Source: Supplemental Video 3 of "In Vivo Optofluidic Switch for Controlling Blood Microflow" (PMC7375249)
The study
The authors use scanning optical tweezers (1064 nm laser, steered quickly between several trapping points) to hold, arrange and rotate natural red blood cells inside vessels of living, anaesthetised adult zebrafish (90 days old, in tricaine, immobilised on agarose), and test what this does to local blood flow.

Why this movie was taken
It is the rotation experiment, at a place where two vessels, labelled Branch I (below) and Branch II (right), meet, in a vessel the authors describe as naturally blocked. Single panel, transmitted-light greyscale, 60x water-immersion objective; no fluorescent marker, and no genotype is given. The dashed blue circle with an arrowhead is drawn on by the authors and marks where cells are rotated and in which direction (anticlockwise); the 'Rotation Switch' label gives its state. Other coloured words and arrows are also author annotations. Playback is marked 2x; camera maximum 60 Hz. No clock or scale bar is visible in the frames seen.

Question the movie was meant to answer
Does rotating red blood cells at the vessel entrance affect the movement of other red blood cells in the two branches, and if so, where and in which direction?

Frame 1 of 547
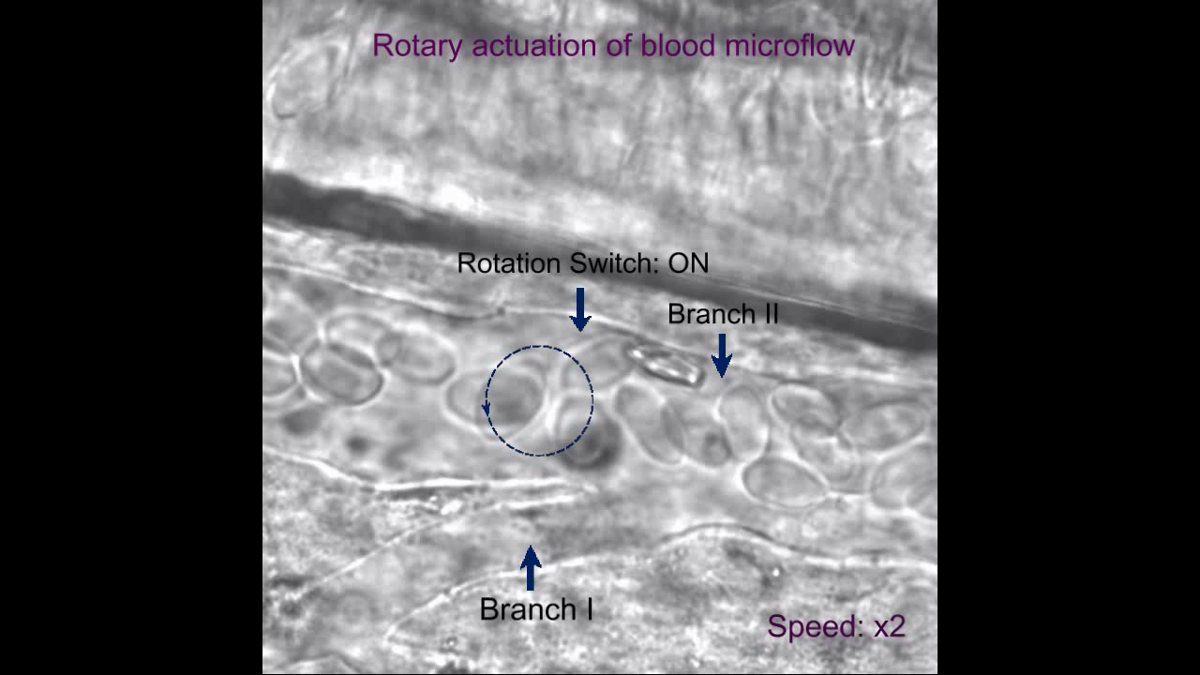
This is a junction of small blood vessels in a living adult zebrafish, where a thin tongue of wall tissue separates the main lumen from the narrower Branch I beneath it. Zebrafish red cells are nucleated, flattened ellipsoids. Here they appear as ovals when face-on and as a refractile rod when edge-on, like the one against the upper wall near Branch II. Normally the heart's pressure drives plasma and cells through such vessels, and the resistance of each branch helps set how they are shared. The authors call this vessel naturally blocked, so that drive should be weak here, although the frame does not show where or why.

At this scale viscosity dominates inertia, so a cell turned by the laser should drag plasma around it and push its neighbours only while it is being driven. The experiment asks whether that local stirring carries cells in either branch.

Red cells crowd Branch II and the upstream-or-downstream lumen on the other side, while Branch I's mouth holds no distinct cell. At least two cells overlap the marked circle, one beside a dark, probably out-of-focus body. The switch already reads ON, so this is not an undisturbed baseline. The crisp outlines fit slow flow, but one frame cannot show motion or its direction.

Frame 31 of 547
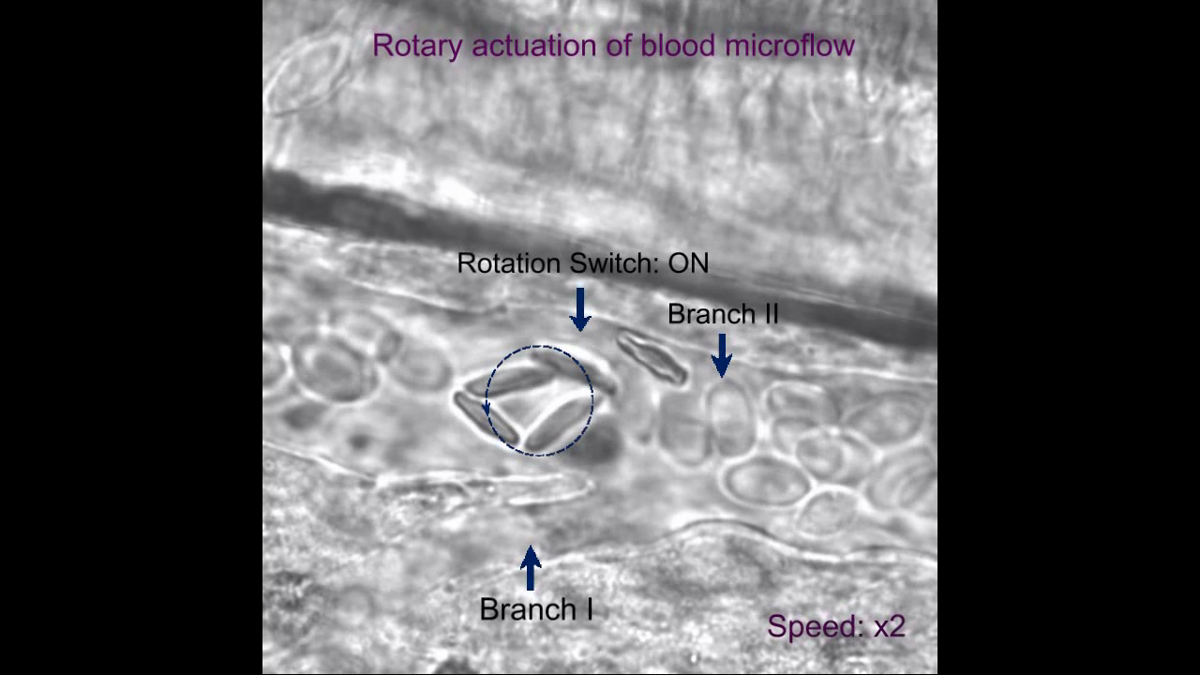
The laser is now gathering red cells into a driven rotor. In its opening moments the cells at the circle barely moved, so despite the ON label the first frame looks closer to a baseline than I suggested. Then one cell turned edge-on at the side facing away from Branch II and swept down the rim while another passed along the bottom, both anticlockwise. Now four cells stand edge-on, end to end around the ring. Human red cells held by paired optical traps also sit side-on (PMC4792142), which would explain the flip from ovals to rods. The dark body stays put, so it is probably not trapped.

Outside the ring, the rod-like cell and the Branch II cells creep toward the junction by about a tenth of a cell length, while the opposite lumen's ovals shift slightly away from it. All of them thus move the same way, like a faint throughflow out of Branch II. A trace of this precedes the ring, so residual flow is possible, but most of it comes as the ring closes, so early stirring probably adds to it. Branch I still shows no distinct cell. A focus change partway through probably accounts for the extra oval low in Branch II.

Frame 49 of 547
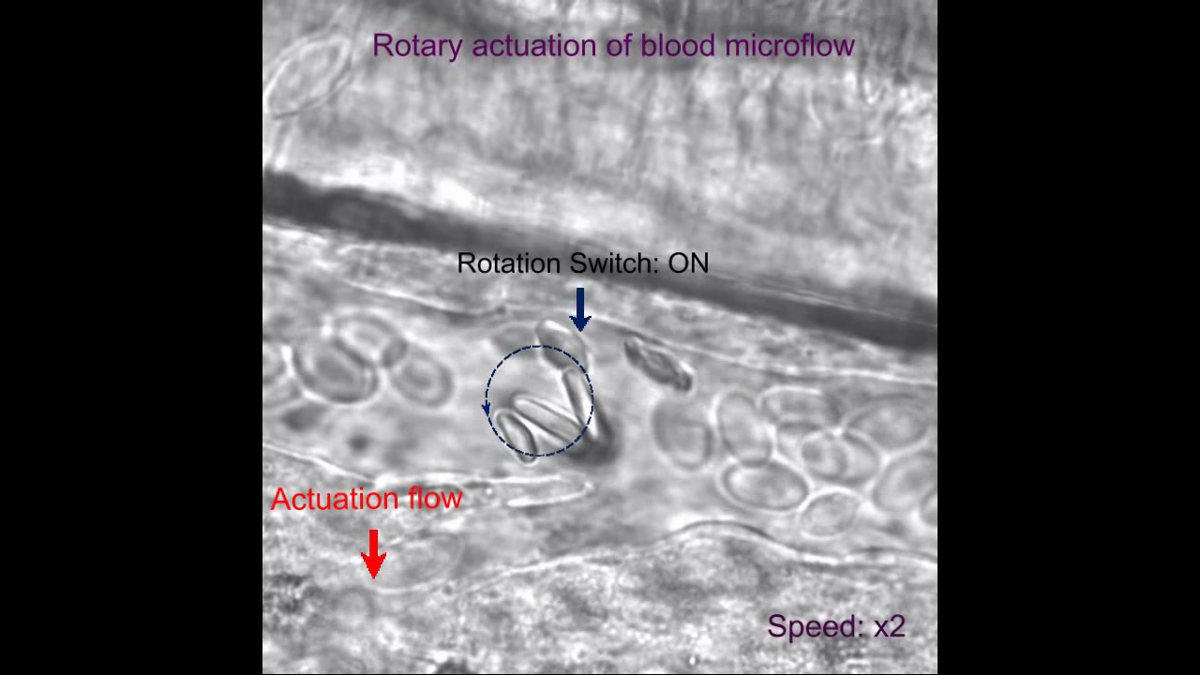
The rotor is now running, and its stirring has begun to reach cells outside it. Trapped red cells turn anticlockwise in an uneven group, bunching along one side, spreading around the rim, then bunching again. They probably slip and catch up between the stepped traps. A paler cell lying between the ring and Branch II is gone from there by the end and seems to have been picked up at the ring's near side, where the rotor now holds about five cells rather than four.

In Branch I, a faint oval red cell edges in from the far end and then jumps forward, covering roughly a cell length toward the junction, where none was distinct before. This is inflow from Branch I, and it begins soon after the ring forms. The direction fits the rotor's lower edge sweeping past the branch mouth away from Branch I, though one cell could also have arrived by chance.

In Branch II, the creep toward the junction first continues slightly, then reverses abruptly at the moment the Branch I cell jumps forward: the nearest oval and the packed cells beyond shift outward by a small fraction of a cell length. The two movements are therefore probably one flow, from Branch I into Branch II.

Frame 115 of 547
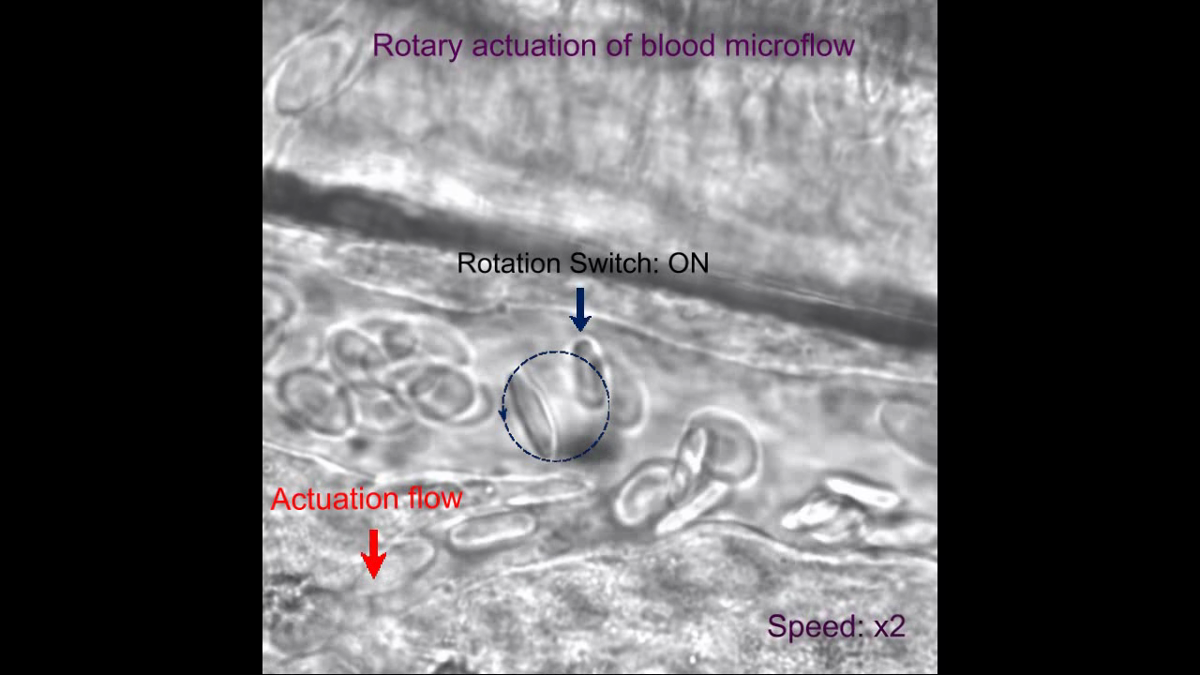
The stirring now coincides with sustained transport through the junction, with red cells leaving Branch I and passing into Branch II. Cells come along Branch I one after another, turn edge-on at its mouth, collect beside the lower wall just beyond it and string out into Branch II. Meanwhile the rod-like cell near the upper wall drifts steadily into Branch II and is lost from view, and the packed ovals there are displaced. The outward reversal noted earlier was therefore the start of this flow. The route fits an anticlockwise rotor, whose lower edge drags plasma from Branch I's mouth toward Branch II.

The travelling cells repeatedly switch between face-on and edge-on, probably tumbling in shear and jostling as they crowd at the mouth.

Late in this stretch the opposite lumen also discharges toward Branch II. Its ovals hold almost still, then advance by more than half a cell length in a short burst. At least two cross the ring face-on without being turned into rods, emerge on its Branch II side, and more ovals close up behind. The rotor was carrying few cells then, so it probably did not grip them. Such a burst looks more like net throughflow than stirring, and some abrupt jumps here may be cuts. Without an OFF period, recovering heart-driven flow remains possible.

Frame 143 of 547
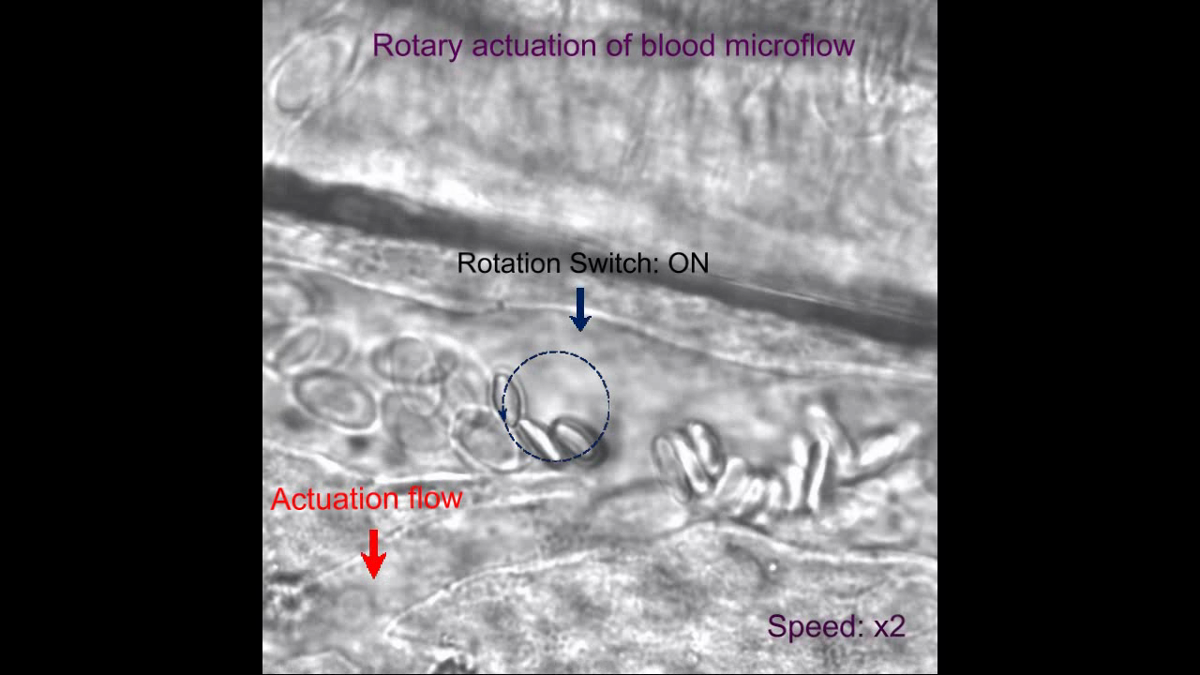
The rotor keeps running, and red cells continue to leave Branch I's mouth and pass into Branch II, now as a dense train rather than scattered cells. A pair standing edge-on just beyond the mouth moves steadily toward Branch II, while more cells line up close behind it, ending in a tightly packed row. Hydrodynamic crowding probably turns these flattened cells side by side. They lie outside the ring, so direct optical alignment is less likely. One cell nearer mid-lumen crosses about twice as fast as this pair, consistent with slower plasma near the wall or drag within the crowd.

Branch I looks sparser by the end, with only a faint cell near its mouth, so supply may be uneven, although focus could hide cells. After its burst the opposite lumen settles to a slower advance of about a third of a cell length, and its nearest oval is drawn toward the ring's lower rim. Both entrances therefore feed the junction, one as a steady stream and the other as a creep after a burst. The trapped cells still bunch and spread anticlockwise, but heart-driven flow remains untested without an OFF period.

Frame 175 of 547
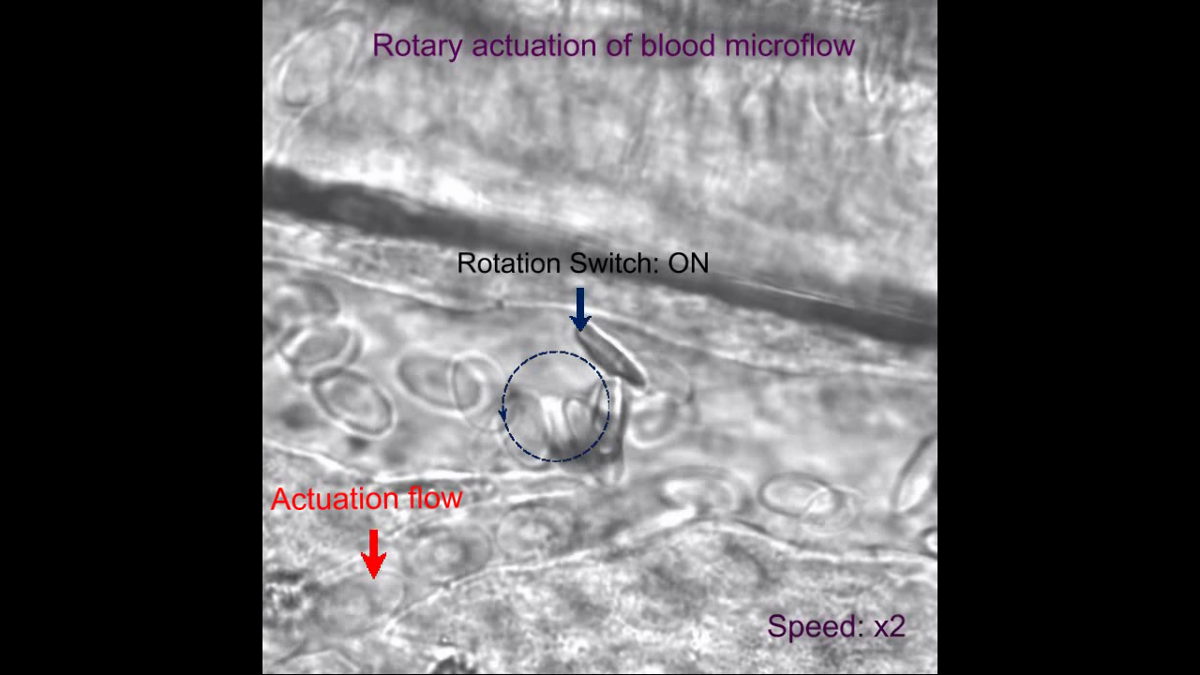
The stirring continues, and the transport from Branch I into Branch II carries on as the dense train comes apart. Its red cells turn from a side-by-side stack into face-on ovals, regroup as short edge-on stacks, then leave along Branch II, with more widely spaced cells following. An upright cell advances by roughly a sixth of a cell length per frame throughout, so this stream looks steady, though a heartbeat could be missed at this sampling. An oval nearer the wall moves less, supporting slower plasma there. One edge-on cell stays at the mouth's lower corner, probably held by adhesion or near-stagnant plasma.

Three ovals now lie in Branch I, so supply has resumed after the lull, although focus may help reveal them.

The rotor's load also changes. Cells from the opposite lumen turn edge-on as they enter, and the ring fills until they stack inside it. Near the end that lumen's nearest ovals jump forward by about a third of a cell length, and in the same moment the stack is shoved to the ring's Branch II side, with cells spilling past it and a rod beyond the upper rim. A second burst of throughflow probably overcame traps that were already overfilled. The Branch I stream does not jump with it, so the burst is largely confined to the opposite lumen. Without an OFF period, returning heart-driven flow remains possible.

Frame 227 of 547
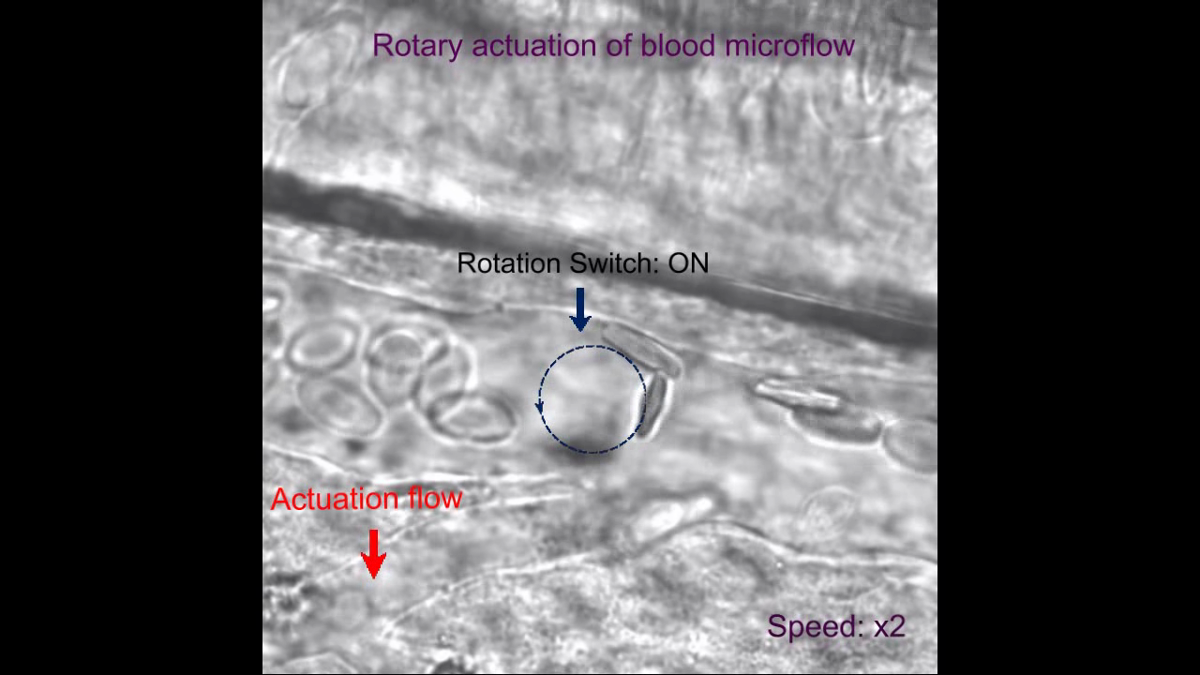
The junction is still sending red cells into Branch II, but their source has apparently shifted from Branch I to the lumen on the rotor's other side. Branch I's last visible batch crowds at the mouth, turns edge-on and leaves, and its channel then looks empty, although focus could hide cells. One edge-on cell remains at the mouth's corner, and a faint oval near Branch II's lower wall barely moves, so plasma there is probably sluggish or these cells are stuck.

The authors have also moved the ring toward Branch II. Face-on cells spilled earlier drift out along mid-lumen, while others from the opposite lumen turn edge-on and stack at its near rim. That stack then breaks: its cells sweep under the ring's lower edge, come up on the Branch II side and leave as an end-to-end chain along Branch II's upper side. Under the ring and up its far side is the way an anticlockwise rotor would carry them.

The opposite lumen's ovals surge forward together during this release, by half to nearly a full cell length within a few frames, then stop again. Stirring alone would not move the whole lumen in one burst, so a pulse of net throughflow, or pressure held back by the loaded ring and suddenly freed, probably contributes. Only about two cells remain at the ring's outer rim.

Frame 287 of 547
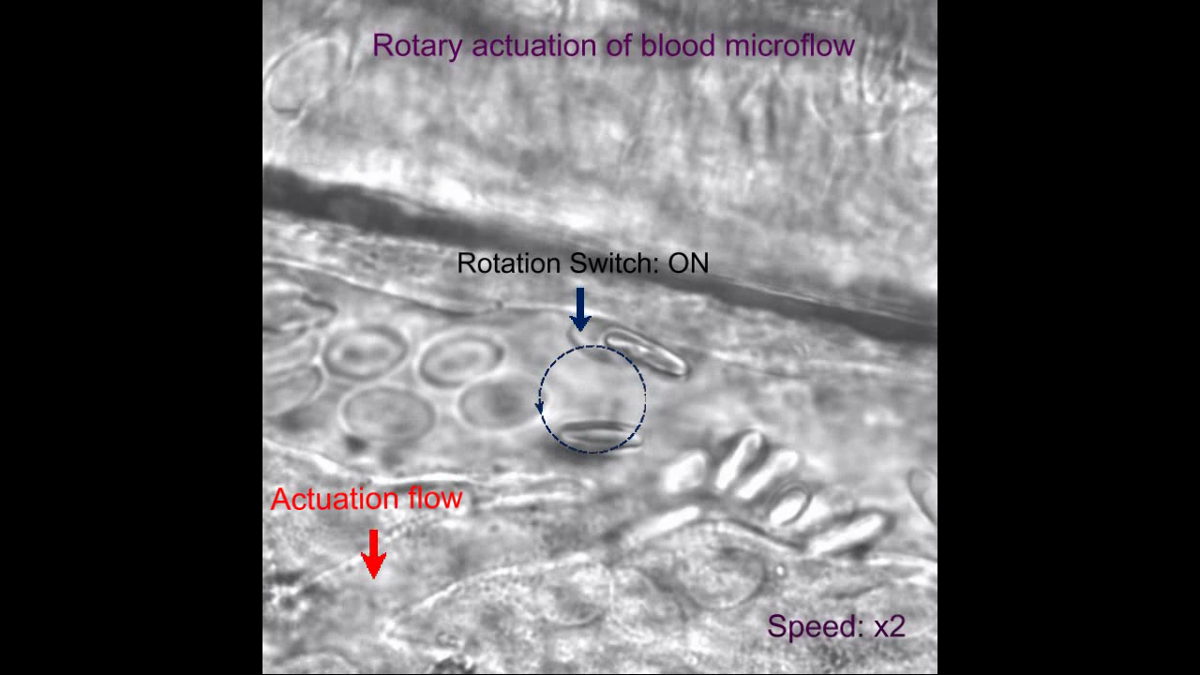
Branch I is supplying the junction again, so the switch in source I described was only a pause. A faint oval shows in Branch I early on, then edge-on and face-on red cells crowd at its mouth and peel off along the lower wall into Branch II. A short train of mostly upright cells now follows, so delivery comes in batches, probably as cells jam at the narrow mouth and release. The faint oval near that wall is no longer distinct and may have been displaced or hidden.

The opposite lumen's ovals stay still for some time, then jump. Within a few frames the nearest one advances by over half a cell length into the ring's lower side, and the rotor's trapped rods are pushed out toward Branch II in the same moment. Meanwhile the Branch I cells gathered at the mouth hardly move, so this burst belongs to the main lumen rather than to both inlets. The ovals behind rearrange and are nearly still again by the end, and the captured one turns edge-on. Driven cells still go round anticlockwise with few on board, while one or two linger beside the upper wall, probably where the rotor's drag opposes the throughflow.

Two inlets behaving differently argues against one shared pressure pulse. Brisk transport below beside a mostly still lumen fits local pumping, but without an OFF period flow arriving through Branch I itself is not excluded.

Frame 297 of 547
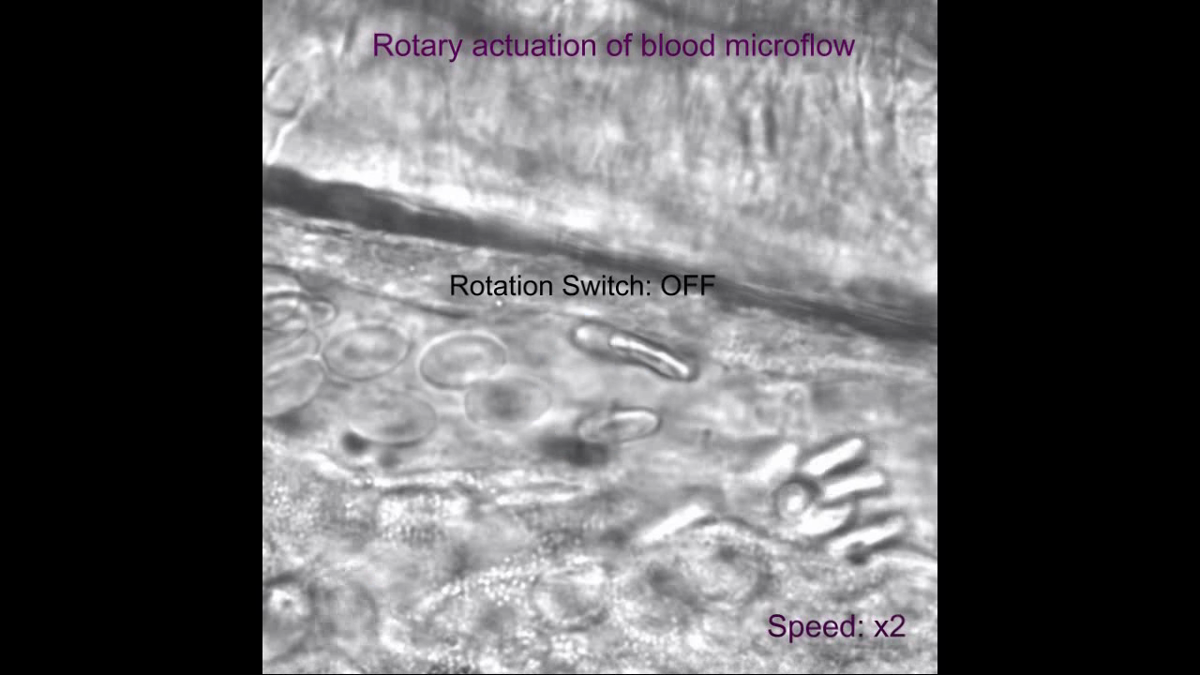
The laser has now stopped driving the rotor, giving the experiment its first OFF state. The cell along the ring's lower rim opens from an edge-on rod into a tilted oval, as expected when a flattened red cell is freed from the trap's alignment. This begins just before the label changes, so the cell may have slipped its trap or been released slightly earlier.

Up to the switch, the Branch I train advances steadily into Branch II. Its upright cells lean over, their mid-lumen ends leading, and close into a fan, probably because plasma moves faster there than by the wall. The edge-on cell at Branch I's mouth stays put, as do the rods by the upper wall, while the opposite lumen's ovals barely shift.

The train is farther along in the OFF frame, but the focus also jumps, suggesting a cut, so that step cannot be read as OFF-state motion. Stalling would now support local pumping; continued movement would favour heart-driven flow.

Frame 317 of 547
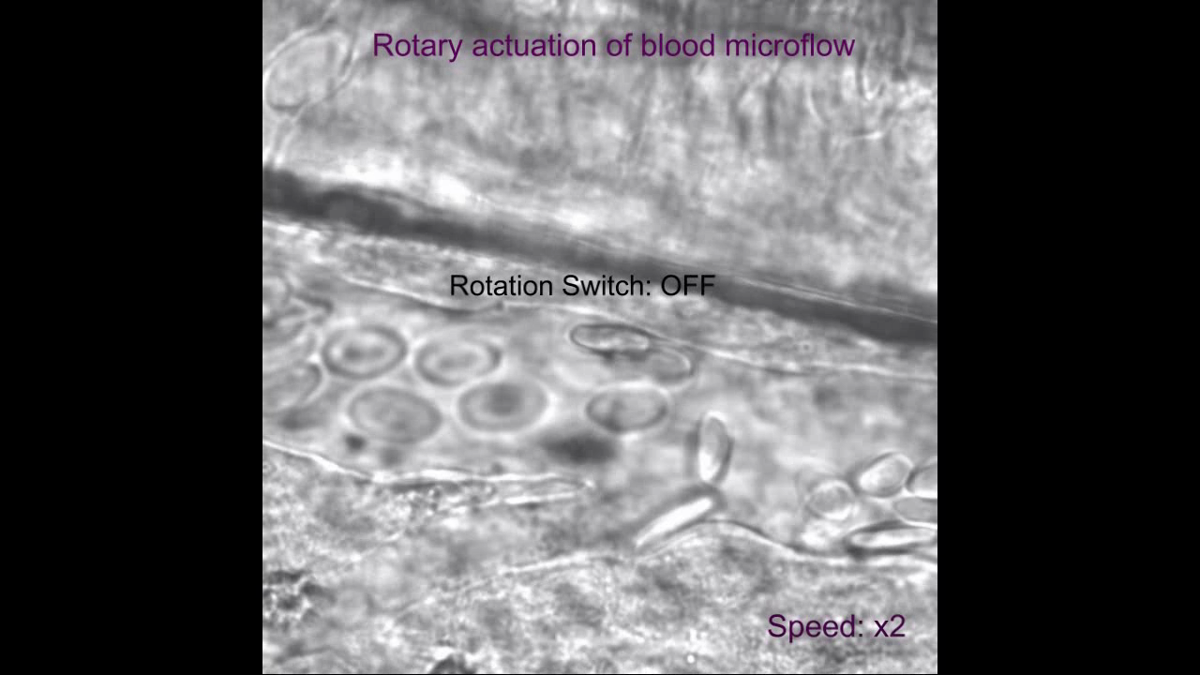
Red cells keep arriving from Branch I after the drive is switched off, so the rotor is not the sole source of flow. The train already in Branch II slows to well under its earlier pace, and its rearmost cell near the wall almost stops for a while. Yet a new oval runs the length of Branch I at about a third of a cell length or more per frame, turns upright at the mouth and moves on more slowly where the channel widens.

Viscosity should stop plasma almost at once when stirring ends, so coasting cannot explain a cell that crosses Branch I entirely in the OFF state. Residual heart-driven pressure probably does, although earlier stirring may have loosened the blockage or stretched vessel walls may be recoiling. My reading of brisk transport beside a still lumen as favouring local pumping is therefore weakened, although the train's slowing leaves room for a rotor contribution.

The opposite lumen's ovals barely move. The formerly driven cell at the ring's lower rim opens into a full oval, consistent with trap release; other cells also look more face-on, though a focus shift contributes. The mouth's edge-on cell remains stuck.

